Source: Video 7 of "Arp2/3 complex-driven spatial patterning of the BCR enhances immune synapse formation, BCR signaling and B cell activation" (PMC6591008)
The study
The authors place mouse B cells on living antigen-presenting cells (APCs), film the contact site, and test what the Arp2/3 complex, which nucleates branched actin, does in the organisation of B cell receptors and in B cell activation.

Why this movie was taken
It is the drug-treated half of a pair; a separate movie shows cells given the inactive analogue CK-689. A20 D1.3 B cells (a mouse B-lymphoma line with a receptor specific for hen egg lysozyme) were pre-treated for 1 h with 100 µM CK-666, an Arp2/3 inhibitor, then added to COS-7 cells carrying the membrane-bound antigen mHEL-GFP. White is this antigen; no separate B cell or actin marker is shown. Spinning-disk confocal imaging of the B cell-APC contact site, one image every 12 s, played at 10 frames per second. Four representative cells are shown; the file opens with a title card ("CK-666 Cell 1"). The printed clock appears to be min:s. No scale bar is visible in the supplied frames.

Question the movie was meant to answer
How is antigen distributed at the contact site, and does that distribution change over time, when the B cells are treated with CK-666?

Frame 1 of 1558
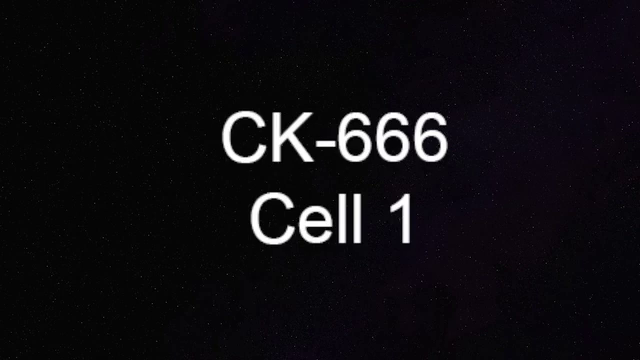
An A20 D1.3 B cell is about to meet a COS-7 cell that displays hen egg lysozyme, fused to GFP, in its plasma membrane. The B cell's receptors bind this lysozyme, and because the antigen can diffuse in the living APC membrane, receptors that bind it can drag it into clusters. mHEL-GFP therefore reports indirectly where engaged receptors gather, although unbound antigen also glows and neither the receptors nor actin are labelled.

In other work, B cells on APCs extend actin-rich protrusions to probe the surface, form receptor-antigen microclusters, and move these inward on retrograde actin flow and dynein-driven transport until they merge into a central cluster, the cSMAC. Signalling from the microclusters supports activation. The Arp2/3 complex nucleates the branched actin thought to drive much of the probing and flow. CK-666 holds the complex in its inactive conformation, but should leave formin-built filaments, myosin and microtubules largely available, so the test is whether antigen can still be gathered and centralised without normal branching.

The frame is only the title card for the first CK-666-treated cell. No contact or antigen is visible yet, so the drug's effect cannot be judged; the 1 h pre-treatment means that inhibition should precede contact.

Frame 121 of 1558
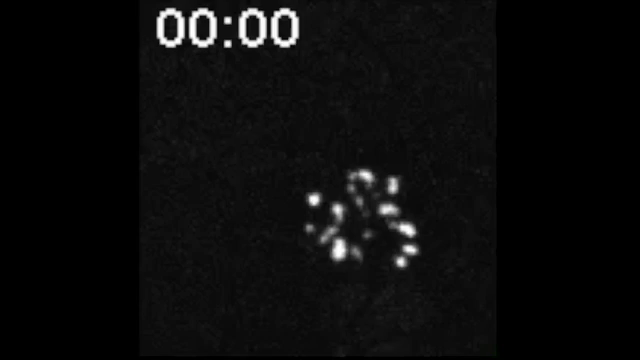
The CK-666-treated B cell has already gathered mHEL-GFP into about fifteen separate clusters when the clock reads 00:00, so its receptors were binding antigen before this first image and the clock does not mark first touch. The clusters are confined to one roughly round patch, while the surrounding APC membrane is almost dark at this contrast. That fits B cell receptors locally trapping diffusing lysozyme better than pre-existing aggregates on the COS-7 cell.

Forming these microclusters therefore does not seem to require normal Arp2/3 activity, although the drug may not block it completely. Receptor binding and antigen diffusion, perhaps helped by formin-built protrusions, could suffice.

Many of the brightest clusters lie toward the edge of the patch, with only faint ones near its middle, so no cSMAC has formed. This is expected early in any contact and does not yet reveal a drug effect; the test is whether the clusters now move inward and merge. Elongated clusters may be neighbours not resolved from each other, or antigen gathered along membrane ridges.

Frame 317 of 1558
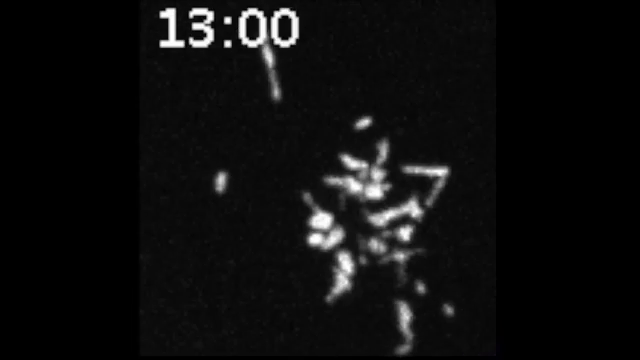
Over 13 minutes the CK-666-treated B cell keeps collecting antigen but does not centralise it. Neighbouring microclusters grow and join locally, mostly in the first few minutes: those on one flank fuse into a bar by 02:12 that then stays roughly in place. mHEL-GFP remains in many separate groups with no cSMAC, and within the main patch it spreads outward slightly rather than closing in, its mean spread rising by about 15%. Receptor capture and short-range merging thus continue, while sustained inward transport appears weak, as expected if branched actin drives retrograde flow. Attributing this to the drug needs the CK-689 cells.

Antigen gathering also reaches beyond the patch. From 03:36, new clusters appear well outside it, and several lengthen into thin, straight streaks; one gains a second arm at a sharp angle by 10:48. The B cell is probably capturing antigen along long, thin protrusions: in another movie of this study, CK-666-treated cells with labelled F-actin extend just such protrusions, with antigen along them. Ridges on the COS-7 cell could also shape the streaks, and without a B cell marker their connection to this cell is unproven.

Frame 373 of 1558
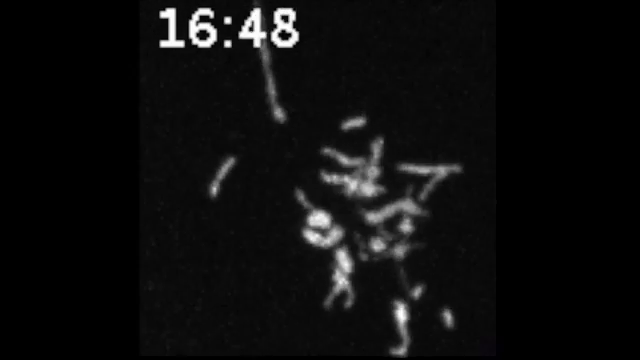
The CK-666-treated B cell still does not centralise its antigen: the main mHEL-GFP groups hold their positions for almost four minutes, and no cSMAC forms. The only clear merging is local, where two neighbouring clusters on one flank join into a crescent beside a third, which stays distinct. Sustained inward transport thus remains weak even this late in the contact.

Antigen instead keeps spreading along lines. An outlying spot lengthens into a streak, a cluster at the patch edge has split into two prongs by 14:24, and the straight arm of the angled pair grows past their junction, making it a branch point or crossing. Probably receptors are capturing antigen along thin, slowly extending protrusions, or along contacts with COS-7 membrane ridges. The longest distant streak advances its tip toward the patch but runs out of the field, so it could belong to another cell.

Several central groups dim and thin while the flank clusters stay brighter; bleaching, focus or antigen redistribution could contribute.

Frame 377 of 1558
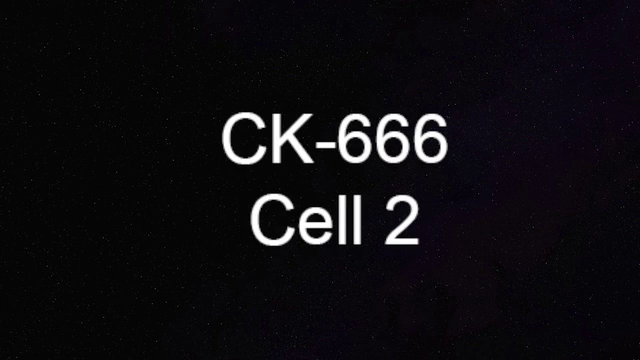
The first CK-666-treated B cell leaves the movie with its antigen still scattered: at 16:48, the last image seen of it, mHEL-GFP remains in many separate clusters and streaks, with no cSMAC. Its receptors could capture antigen and merge it over short distances, but not bring it together within this time. Delayed centralisation cannot be told apart from a permanent block, because the record stops here.

A title card now introduces a second treated cell, so the change of scene is not a biological event. This cell tests whether the failure recurs. If weak transport results from Arp2/3 inhibition, its microclusters should also form yet stay dispersed; if they centralise, the first cell may simply reflect cell-to-cell variation or a poor contact. Streaks here too would make a chance COS-7 ridge pattern less likely.

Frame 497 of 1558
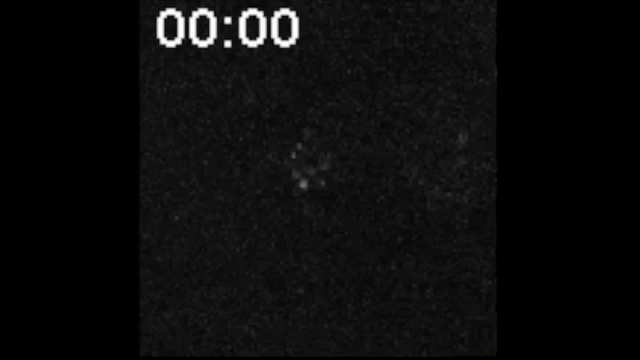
The second CK-666-treated B cell is caught early in antigen gathering: at 00:00 about seven small, faint mHEL-GFP clusters sit close together in a compact patch, barely above the surrounding APC membrane. Microcluster formation under the drug thus appears to recur, supporting the idea that receptor binding and antigen diffusion can start it without normal Arp2/3 activity.

The patch is smaller and has fewer clusters than the first cell's at the same clock time, so this B cell has probably touched its APC more recently, or through only a small contact. Less antigen on this COS-7 cell could also explain the weak signal, and brightness cannot be compared safely if the displays were scaled differently.

The clusters being close together is not centralisation, since they are still separate and may simply mark where contact began. The test is whether they grow and merge as the contact spreads, or stay dispersed. Faint antigen spots well to one side may belong to another contact or to uneven COS-7 membrane.

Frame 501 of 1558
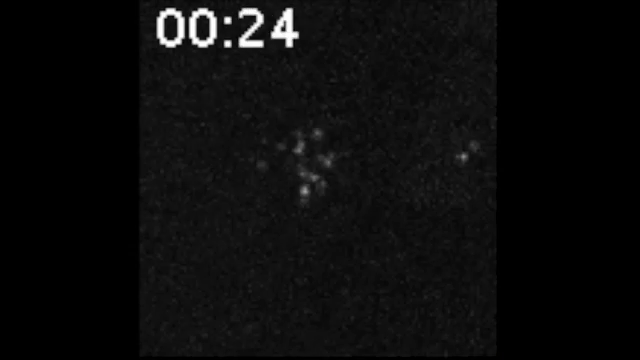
The second CK-666-treated B cell is rapidly capturing antigen while its contact with the APC spreads. In 24 s its mHEL-GFP clusters brighten and rise from about seven to ten or more, with new faint spots appearing beyond one flank of the original patch. This supports the earlier guess that the cell touched down only recently. Receptors are probably trapping lysozyme as it diffuses past and as new membrane comes into contact, so early spreading continues to some degree despite the drug. The B cell settling into the focal plane could contribute to the brightening.

Growth is local and outward: two neighbouring clusters join into one elongated body and others link into a short chain, but the brightest cluster stays near the patch edge and nothing converges on the middle. So early in the contact, this says little yet about inward transport.

The distant antigen signal has sharpened into two compact spots, so active capture there now looks likelier than uneven COS-7 membrane, whether by this cell's protrusion or by another B cell.

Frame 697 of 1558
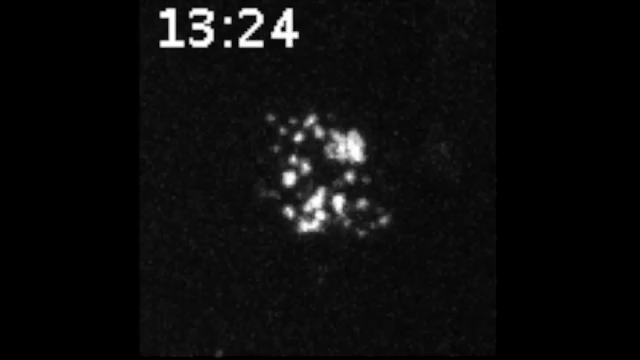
The second CK-666-treated B cell also gathers much antigen without centralising it, so the first cell's failure recurs. Capture is fastest early: by 02:36 the contact has many bright microclusters and about 1.4 times its radius at 00:24. Spreading then slows but continues to about 07:00, reaching roughly 1.7 times that radius, while neighbouring clusters join into short chains and arcs.

From 04:36, merging on one flank builds a dense aggregate that compacts by 09:00 and then stays off-centre, while clusters on another side join into a hooked mass by 11:12. The middle is not enriched: the share of antigen within the inner half of the radius falls from about a third to a fifth by 05:00 and returns only to about a quarter, no more than even scattering would put there. Short-range movement therefore persists, perhaps through diffusion, residual actin flow or dynein, but lacks a common inward direction. The large aggregate could be a misplaced collecting point rather than simple local fusion.

No long streaks appear, so those in the first cell are not a consistent response. The distant paired spots fade rather than grow, weakening my reading of active capture there; a brief contact is possible.

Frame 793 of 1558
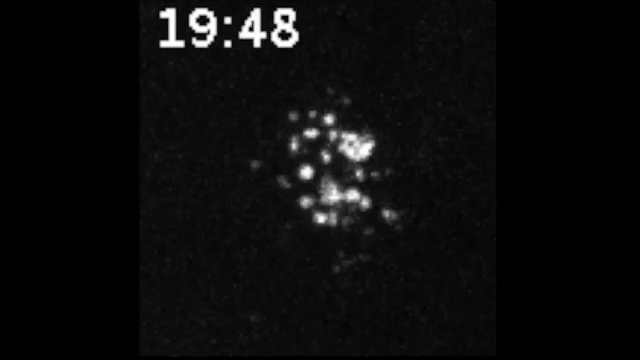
The second CK-666-treated B cell still does not build a cSMAC, but its contact remains mobile. Most mHEL-GFP clusters shift the same way, so this is mainly drift of the cell or APC. Those on the trailing flank travel further than the off-centre aggregate, narrowing the patch slightly, and the share of antigen in the inner half of the contact rises from about a quarter to a third. That suggests weak contraction, perhaps from myosin, dynein or residual actin flow, though too little to bring the clusters together.

Local joining proves reversible: the hooked mass separates by 14:24, and its inner part links with a neighbour into a bar by 15:36. Two adjacent clusters elsewhere drift steadily apart, one heading inward. Some aggregates are therefore loosely associated microclusters rather than fused ones. The large aggregate rounds up and shows a dark interior spot from about 16:48, so it too is probably a packed group.

Faint antigen spots appear beyond two edges, perhaps marking late probing by thin protrusions, but they remain sparse.

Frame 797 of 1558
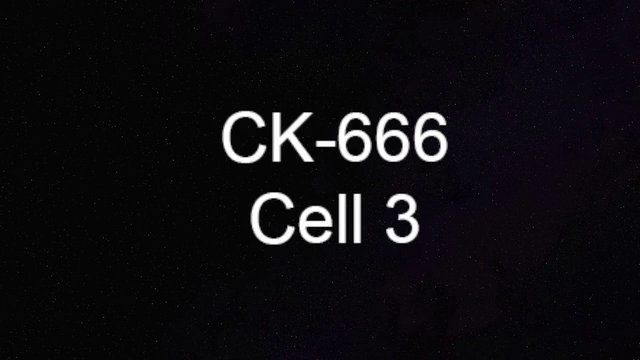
The second CK-666-treated B cell leaves the movie with its antigen still dispersed: at 19:48, the last image seen of it, mHEL-GFP sits in roughly twenty clusters plus one large off-centre aggregate, with no cSMAC. It was followed about three minutes longer than the first cell and apparently from nearer touchdown, so its failure is harder to blame on a short record, although very slow centralisation remains possible.

The scene change is only a title card for a third treated cell, with no contact yet visible. Both cells so far captured antigen and merged it locally without common inward transport, as expected if branched actin normally drives that flow. They differed in outlying streaks and in the large aggregate. The third cell can show which features recur, but linking them to Arp2/3 inhibition still requires the CK-689 controls.

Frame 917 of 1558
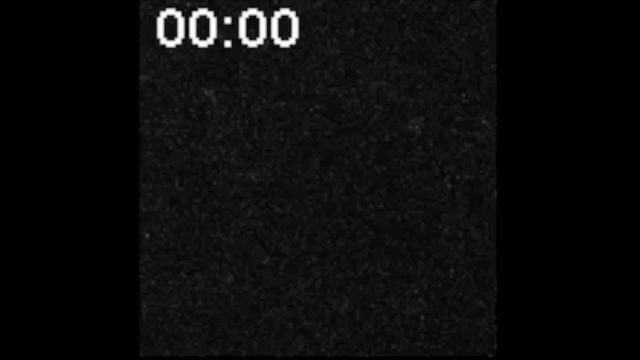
The third CK-666-treated B cell has not yet gathered detectable antigen: at 00:00 mHEL-GFP forms only a faint, roughly even background, with a few specks barely above the noise and no patch of microclusters. The B cell has therefore probably not touched this APC, or touched it so recently that its receptors have trapped too little lysozyme to see. The contact plane being out of focus is another possibility, and without a B cell marker these cannot be separated.

This start is useful because the first two cells already had clusters at 00:00. Here the COS-7 membrane shows no obvious pre-existing aggregates or ridge-like streaks of antigen, so clusters that appear later can more safely be credited to B cell receptor capture. It should also show the contact from nearer its beginning, making any failure to centralise harder to blank out as missed early transport.

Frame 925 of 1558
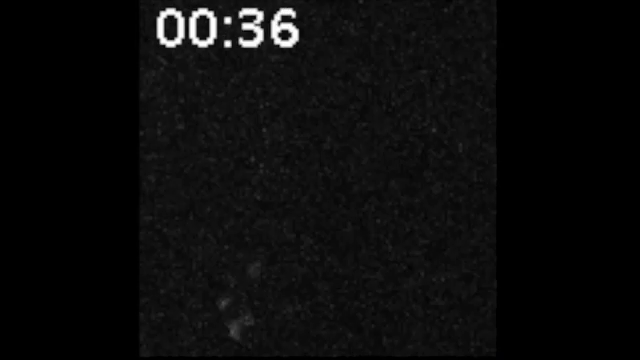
The third CK-666-treated B cell's APC shows its first distinct antigen spots between 00:12 and 00:24, when two mHEL-GFP spots appear in one corner of a previously almost even membrane. By 00:36 there are three or four. The diffuse antigen signal around them does not change, so a large focus shift is unlikely. The B cell may be making its first touches, with receptors trapping lysozyme within seconds despite the drug, but antigen already clustered on a vesicle or membrane fragment passing through would look the same.

Nothing here is a stable contact yet. In 12 s the spots' positions and relative brightness change: the brighter site of 00:24 has no equally bright counterpart in the same place, while the strongest signal is now at the far end of the group. Receptors holding antigen on an anchored contact should keep more or less the same sites. The cell may be making brief touches whose antigen disperses as new ones form; 12 s sampling cannot link individual spots. Either way, it is too early to judge capture or inward transport.

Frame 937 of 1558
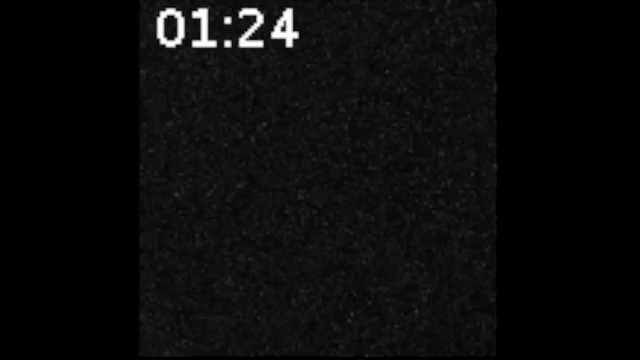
The third CK-666-treated B cell has no stable antigen contact yet. All the mHEL-GFP spots seen at 00:36 are gone by 00:48, and the APC membrane stays even through 01:24, with nothing persisting above the noise.

Such abrupt loss is hard to explain by receptors simply letting go. In other work, the D1.3 receptor binds lysozyme tightly, typically for minutes or longer, so many clusters should not all dissolve within 12 s, although freed antigen could diffuse away that fast. More probably, the antigen left the imaging plane, for example on a B cell protrusion that touched and pulled back. The diffuse membrane signal hardly changes, so a general focus shift is less likely. Antigen-bearing vesicles or membrane fragments passing through are also possible, and would fit the spots' earlier shifts.

A failed probe cannot yet be blamed on Arp2/3 inhibition, and lasting contact probably begins later than 01:24.

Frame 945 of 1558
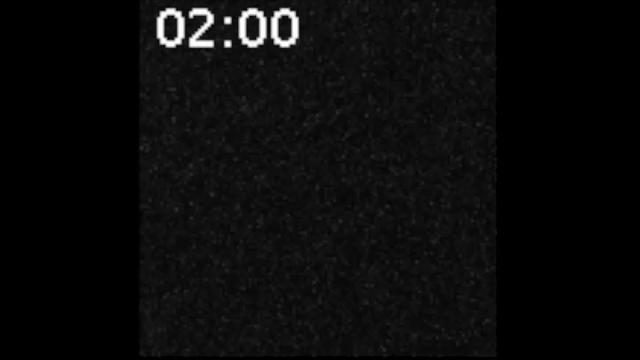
The third CK-666-treated B cell still has no detectable hold on antigen. From 01:24 to 02:00 the mHEL-GFP in the APC membrane stays even, and no bright speck keeps its place from one image to the next, including a slightly larger one at 02:00 that is no stronger than the noise.

The membrane has now been free of clusters for over a minute since the brief group at 00:36, which makes it less likely that those clusters began a lasting contact. Probably the B cell has not settled on this APC, or its contact lies outside the focal plane; the antigen signal alone cannot separate these. Slow attachment through poor probing under Arp2/3 inhibition is possible, but a cell that simply has not yet landed would look the same. Contact age for this cell should therefore be counted from the first persistent clusters, not from 00:00.

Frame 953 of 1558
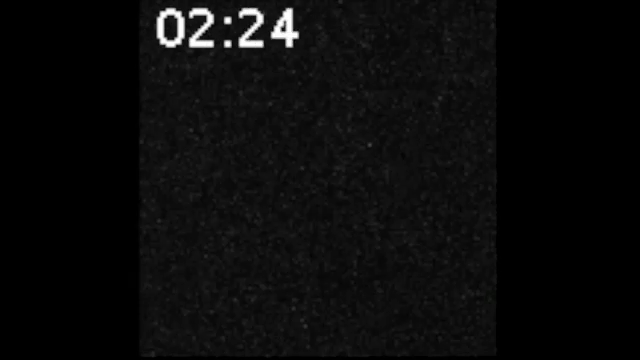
The third CK-666-treated B cell still shows no antigen capture: from 02:00 to 02:24 the mHEL-GFP signal stays even, and no speck lasts from one image to the next. The slightly larger speck at 02:00 has no counterpart at 02:12, so it was noise rather than a starting microcluster.

The APC membrane has now lacked clusters for over a minute and a half since the brief group at 00:36. In the second cell, by contrast, antigen clusters grew visibly within 24 s, so a receptor-bearing contact in this plane should probably have become detectable by now. The B cell has therefore most likely not settled here, or its contact lies out of focus. The signal is so close to the noise that sparse antigen on this COS-7 cell could also hide a weak contact. None of this yet bears on Arp2/3 or on antigen transport.

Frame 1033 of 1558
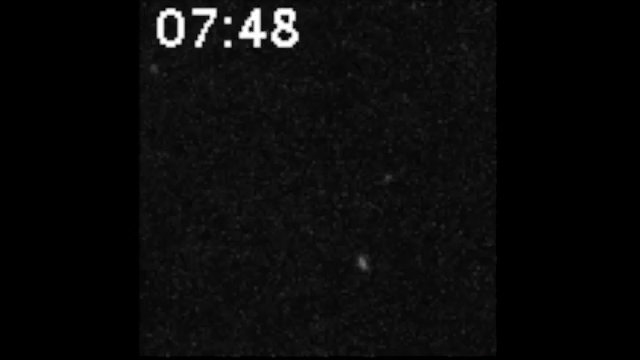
The third CK-666-treated B cell probably now makes its first lasting antigen contacts. The APC membrane remains clear of clusters at 04:12; two faint mHEL-GFP clusters, far apart, emerge from about 04:36-04:48, stand out by 05:12, and are both still in place at 07:48. That persistence fits tight receptor binding, unlike the brief group at 00:36, so contact age is best counted from about 05:00.

Attachment is sparse and slow. The more central cluster flickers, strongest at 06:00 and 06:48, but does not grow. A much brighter spot appears only at 07:24 and is gone 12 s later, so it is better read as a touch or passing antigen-bearing material than as a contact. A separate cluster, not far from the central one, is just visible at 07:36 and already the brightest by 07:48. The B cell is probably touching at isolated points, perhaps with protrusion tips, rather than spreading a broad contact as the second cell did. Poor spreading under Arp2/3 inhibition could explain this, but so could low antigen or a contact partly out of focus. The remote cluster may belong to another cell.

The two lasting clusters barely move, but there is too little captured antigen to judge centralisation.

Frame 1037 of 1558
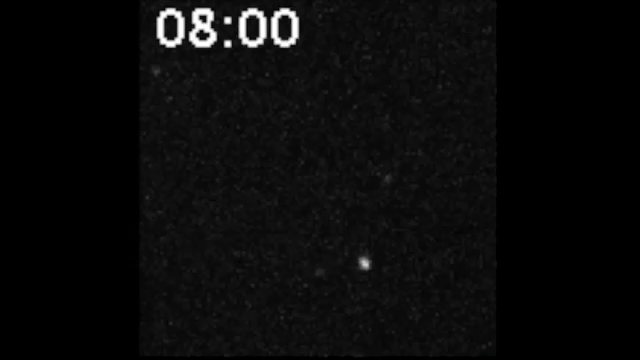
The third CK-666-treated B cell keeps its hold on antigen and strengthens it at one point. Between 07:48 and 08:00 the newest mHEL-GFP cluster stays in place and roughly doubles in peak brightness, becoming rounder, as expected if receptors there are trapping more diffusing lysozyme. The older clusters do not brighten with it, so a general focus change is an unlikely cause. Having lasted since 07:36 and grown in each image, it is more likely to be a real contact than the bright spot seen only at 07:24.

A fainter spot appears beside it at 08:00. It is larger than the noise specks but seen only once, so it could be a new microcluster or a brief touch. If it lasts, the B cell may be starting to widen its contact here, some three minutes after its first lasting clusters.

The older central cluster remains weak and the remote one persists, neither moving appreciably. Capture is therefore still at isolated points, and 12 s is too short to judge inward transport.

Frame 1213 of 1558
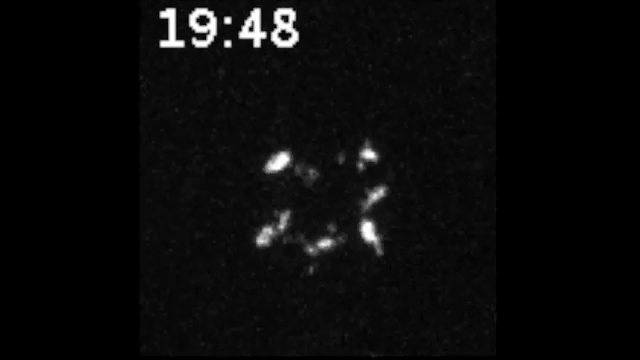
The third CK-666-treated B cell now commits to a broad contact, yet like the first two it does not build a cSMAC. Spreading takes about two minutes: between 08:00 and 10:00 its antigen grows from one bright mHEL-GFP cluster to about nine, added one after another around a largely empty middle. The faint spot of 08:00 brightens at once, so it was a real contact, while the earlier central cluster stays faint. Other bright spots, some at a distance, appear only at 09:00, so brief antigen spots here need not mark receptor capture. Sparse antigen or a lasting spreading defect no longer explains the slow start.

Afterwards it mainly enlarges and reshapes existing clusters. Two on one flank link by 19:48, while a streak opposite forms by 15:48, separates, then rejoins. The ring narrows along some sides by just over a quarter at most in ten minutes, but its overall spread falls only about 6%. This suggests weak contraction, perhaps from myosin, dynein or residual branched actin; in other work CK-666 lowers the fraction of B cells that contract after spreading (PMC10715734). Inward transport is thus slow and incomplete rather than absent. The remote spot was probably unrelated, as it stayed outside this contact and faded.

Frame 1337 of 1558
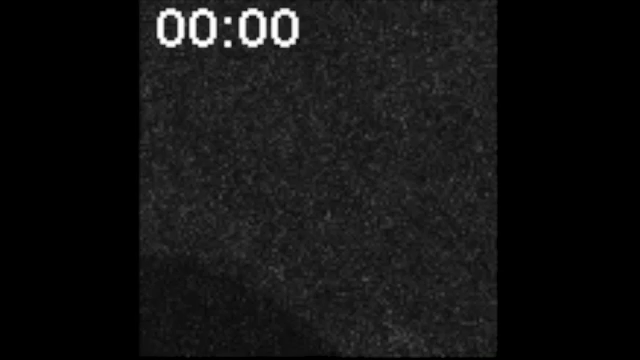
The fourth CK-666-treated B cell has not yet gathered antigen: at 00:00 its APC shows only diffuse mHEL-GFP, with no cluster above the noise. It has probably not touched down in this plane, so, as with the third cell, contact age should count from the first persistent clusters.

The lysozyme is spread fairly evenly through the COS-7 membrane but stops at a curved border, beyond which the signal drops. This is probably the APC's edge, although membrane leaving the focal plane, for example over the nucleus, could look similar. If it is the edge, a B cell landing nearby can capture antigen on only one side, so a lopsided pattern there should not be blamed on Arp2/3 inhibition.

The third cell was last seen with its antigen still in a broken ring, about 12 minutes after it began spreading broadly. All three cells so far captured antigen without forming a cSMAC.

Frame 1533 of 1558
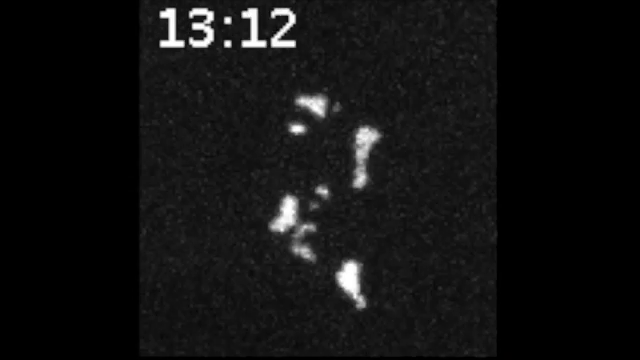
The fourth CK-666-treated B cell captures antigen quickly but does not centralise it, as in the other three. No cluster shows at 02:00, two small mHEL-GFP clusters appear at 02:12, and by 02:24 four already span the full length of the contact; about nine or ten fill it by 04:24. The contact is therefore laid down within half a minute, unlike the third cell's three minutes of isolated points, so slow spreading is not a constant effect of the drug. A cell settling into focus could contribute.

From then on antigen is mainly rearranged locally. Two clusters on one flank join into a bar by 06:12, which absorbs a small neighbour by 11:00, and others thicken or change shape. The main groups barely approach one another and no cSMAC forms some 11 minutes after first capture, so common inward transport is very weak here.

Antigen around the contact fades almost to the level beyond the APC border, most quickly while the clusters grow, so receptor capture probably depletes it, with bleaching adding to the loss. The lowest clusters stay about a third of the contact's length from that border, so the edge does not obviously shape the patch. The bar dims by about a sixth between 08:48 and 13:12, but other main groups dim similarly, which points to bleaching or focus rather than antigen uptake.

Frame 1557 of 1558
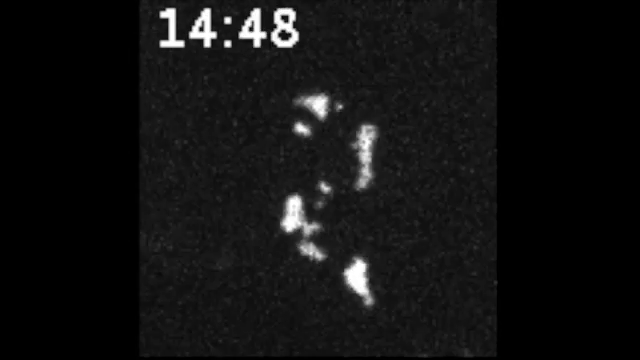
The fourth CK-666-treated B cell ends the movie with its antigen still dispersed: at 14:48, more than 12 minutes after first capture, the same main mHEL-GFP groups span the contact and no cSMAC has formed. Most clusters shift slightly in one direction, while the bar on the far flank moves less, so the contact narrows by only a few percent. Drift of either cell, or weak residual contraction, would explain this. One large flank cluster draws in its outer lobe and becomes more compact, so some local rearrangement continues. The bar persists without clear further loss, giving no support for antigen uptake.

All four treated cells therefore capture antigen and rearrange it locally, but none gathers it centrally. The CK-689 cells of the paired movie also begin with scattered clusters, yet three of the four draw them into one or two compact bodies within about 10-15 minutes; the fourth stays broad. The contrast fits branched actin supplying the common inward transport, with receptor capture needing it less, although actin flow was not seen here and some Arp2/3 activity may remain.

